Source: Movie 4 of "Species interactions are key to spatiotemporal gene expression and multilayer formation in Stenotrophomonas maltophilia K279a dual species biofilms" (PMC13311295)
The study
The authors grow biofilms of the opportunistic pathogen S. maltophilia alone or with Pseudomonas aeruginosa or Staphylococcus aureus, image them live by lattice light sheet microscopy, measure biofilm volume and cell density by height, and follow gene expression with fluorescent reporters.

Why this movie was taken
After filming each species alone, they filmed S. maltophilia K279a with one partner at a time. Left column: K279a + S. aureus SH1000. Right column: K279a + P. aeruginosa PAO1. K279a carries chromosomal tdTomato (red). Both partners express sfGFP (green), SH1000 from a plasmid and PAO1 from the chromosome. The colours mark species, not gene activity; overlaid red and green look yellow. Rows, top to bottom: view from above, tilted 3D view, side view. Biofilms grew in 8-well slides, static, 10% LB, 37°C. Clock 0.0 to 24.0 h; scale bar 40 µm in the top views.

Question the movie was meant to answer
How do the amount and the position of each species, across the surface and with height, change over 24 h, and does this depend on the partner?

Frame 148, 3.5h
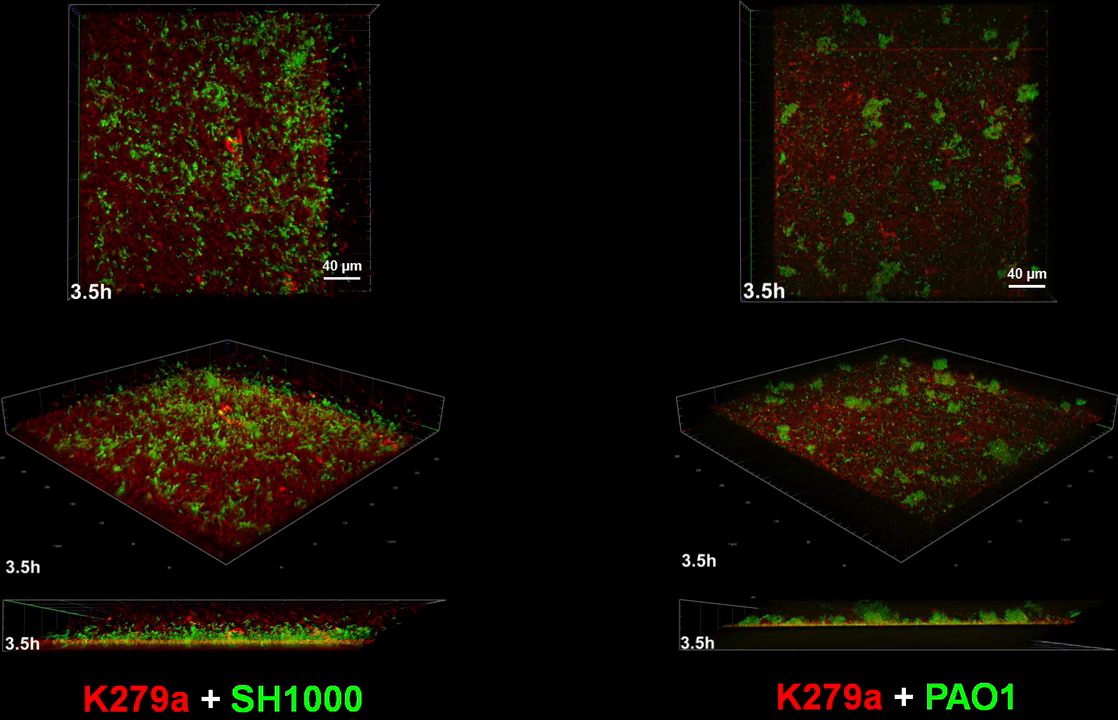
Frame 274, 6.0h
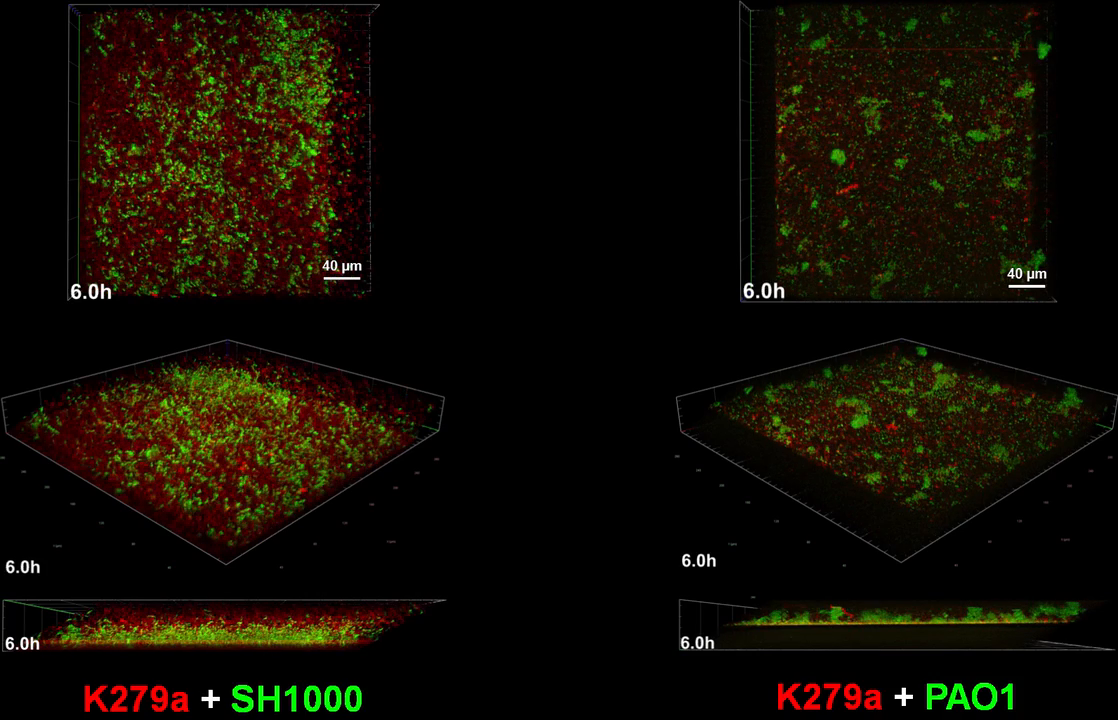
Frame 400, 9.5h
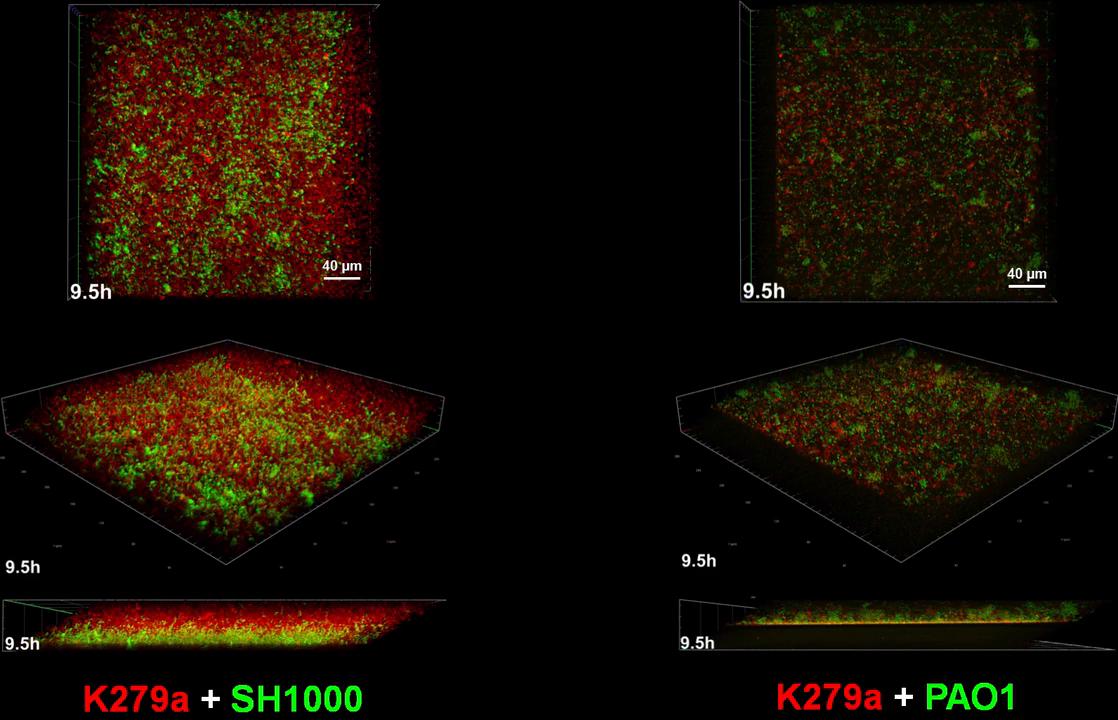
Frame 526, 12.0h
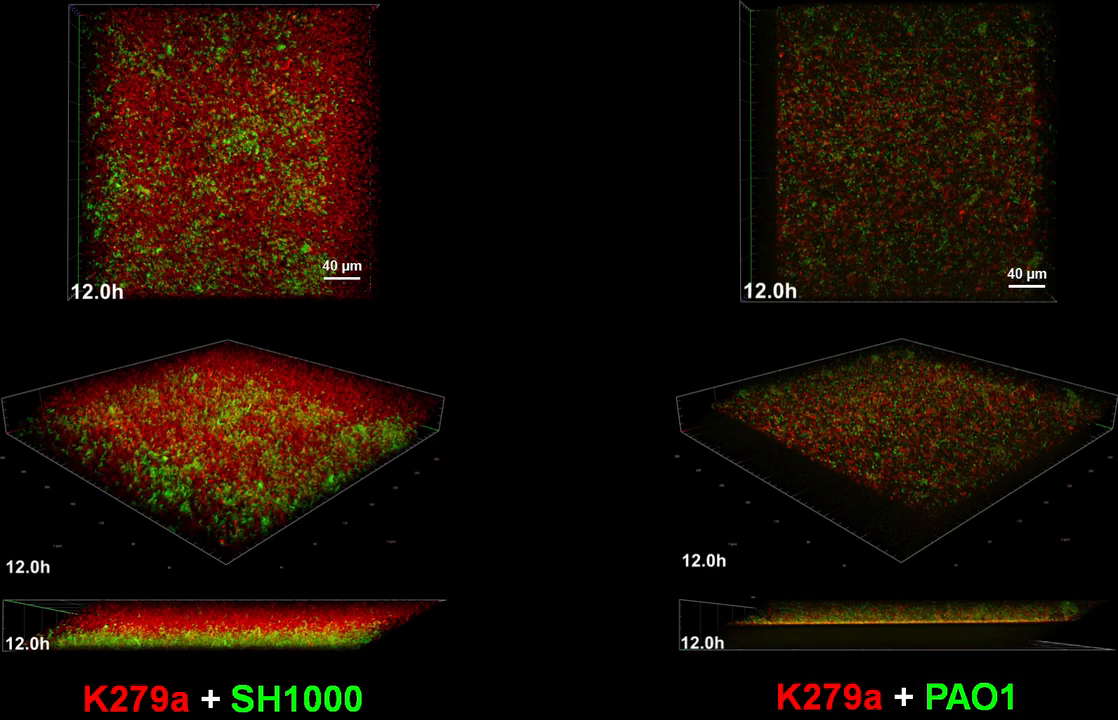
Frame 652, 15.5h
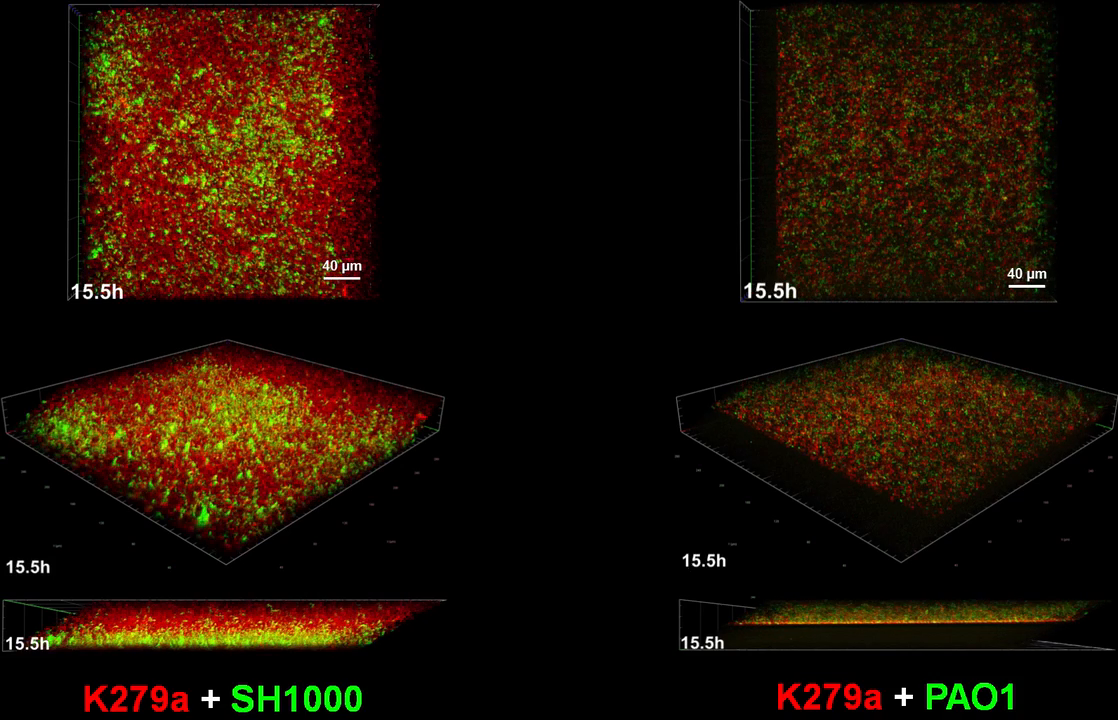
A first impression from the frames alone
A non-motile coccus is rearranged every half hour beside K279a but never leaves the lower layer. Frames: from 2.0 h SH1000's fine pattern is almost entirely replaced between time points, yet in side view it stays in the lower layer to 24 h. The notes record that SH1000 alone forms a far more stable layer. Known: S. aureus has no flagella, and motile P. aeruginosa has been reported to carry it (PMC9849799, cited in the notes). Inference: dense, swimming K279a may act as an active bath that stirs the cocci sideways while gravity or weak adhesion keeps them low. K279a products that weaken staphylococcal attachment, combined with passive currents, could do the same. This would be a way for one species to disorganise another's biofilm without removing it.

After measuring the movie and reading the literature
Staphylococci beside Stenotrophomonas never settle into place
In one filmed well, Staphylococcus aureus growing with Stenotrophomonas stayed low but kept almost none of its fine cell pattern from one half-hour to the next, whereas alone it locked into place; loose attachment could explain this, and stirring by the partner was not tested.

What cannot be tested comes first: there is one K279a + SH1000 field, sampled every 30 min, with no non-motile K279a, beads or supernatant. Stirring by K279a is therefore untested.

What is seen is clear. Staphylococcus aureus cannot swim and, alone, packs into a layer that locks in place. Beside S. maltophilia K279a its fine pattern correlates above 0.15 between successive time points in 0 of 44 intervals after 2 h; alone it does in 44 of 44. Masks of equal area, which remove brightness and saturation, agree: the brightest 6% of pixels overlap by 0.07-0.10 with K279a (chance 0.06) and 0.35-0.73 alone. The frame is not jumping.

"Almost entirely replaced" is right; "entirely" is not. In 21 of 44 intervals correlation slightly exceeds the null's 99th percentile, and the brightest 3% of pixels exceed twice chance in 13 of 44. Only 6-12 h is at chance throughout. Broad patches partly persist late.

The cocci peak near the glass with a 4-8 px tail. The paper reports this position, peaking at 7-15 um, and Fig. 6 gives them a large share up to about 30 um, so "never leaves the lower layer" is too strong.

Stirring is not required. By textbook estimate a loose coccus wanders about 50 um in 30 min and its weight keeps it within 5-10 um. K279a's own pattern is lost in this well too (0 of 44), but kept with PAO1 (44 of 44), so the whole community is loose here. Persistence is greatest at the glass, and loose upper SH1000 reshuffles early even without K279a (0.13). Coarse SH1000 patterns last longer as K279a thickens, though time confounds this.

Some measurements go the other way. Early clumps sit 10-20 um high, which thermal motion does not explain. Upper SH1000 alone becomes stable after 6 h, so something in co-culture prevents settling. PAO1 beside K279a drops to 0.15 or below in 10 of 44 intervals.

I favour failed consolidation, cause unknown: prior occupation of the glass, secretions, currents or swimmers. Fig. 11 draws free cells above the stack but a solid SH1000 layer; turnover is not reported in the text, figures or legends read. P. aeruginosa is already known to break up S. aureus by motility (PMC11389416). What remains new is the measured turnover beside S. maltophilia, in one field. It cautions that a layered picture need not be a settled biofilm.

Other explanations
Active bath, K279a swimmers as main driver (about 25%). For: dense K279a around SH1000; early clumps sit high. Against: swimming is not resolved at 30 min; PAO1 beside K279a stays above 0.15 in 34 of 44 intervals, though those 10 failures, and the PAO1 well's lower and different K279a distribution, weaken this control; SH1000 coarse persistence rises with K279a above it (Spearman +0.81), a test confounded by time, illumination and crowding. At fine scale over 2-15 h the sign reverses but is not significant (-0.26, p = 0.19).
Bulk current in this well (about 25% as contributor). For: at 0 h, 28 elongated red objects lie near 39 degrees (R 0.74) and the only two green ones at 37; both species lose their pattern. Against: only two green objects, scan geometry may align streaks, alignment weakens later, no coherent shift is found.
K279a products weakening attachment (about 25% as cause of looseness). For: K279a secretes proteases (PMC6789491, abstract only). Against: no supernatant test on SH1000; the supplement's supernatant tests use K279a, sm454, SKK55 and PAO1 reporters.
Stage or registration error (under 5%): against, a check.
Display saturation or occlusion (under 10%): equal-area masks keep the contrast; persistence is lost by 2 h when red above is sparse.
Contributor percentages overlap.

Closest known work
Nearest, PMC11389416 (opened by keyword): live imaging shows P. aeruginosa invading and disrupting S. aureus colonies by type IV pili motility, much less in a pilA mutant. Same: a motile Gram-negative loosens S. aureus. Differs: other partner, causal mutant, twitching invasion. Left as new: the measured half-hourly turnover beside S. maltophilia, without a cause, in one field.
PMC10714729 (opened by keyword): same pair, fixed-time K279a/SH1000/K279a sandwich; no turnover in passages read.
PMC9849799 (opened by keyword): S. aureus carried by motile P. aeruginosa; directed carriage.
PMC9273218 (opened by keyword): bacilli swim in S. aureus biofilm and leave cell-free traces.
PMC4992151, PMC9145994 (abstracts only): swimmers enhance passive particle transport.
PMC5233685 (opened by keyword): only pairs with P. aeruginosa.

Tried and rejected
Stage drift: rejected. Trackable local flow: no displaced peaks in 60-px tiles after 2 h (1% of tile pairs above the null's 99th percentile). Saturation of SH1000 alone: tested with equal-area masks; contrast remains. Within-scan smearing: green elongation is similar or higher without K279a at 1-2 h (aspect ratio above 2: 0.27/0.30, 0.29/0.38, 0.35/0.40, with/without), so hooked shapes do not show fast motion. Dose test against K279a density: against stirring at coarse scale, not significant at fine scale over 2-15 h, confounded by time. Diffusion constant: not extractable, since correlation is already near the floor at one interval. Mono SH1000 vertical decay: saturated, not comparable.

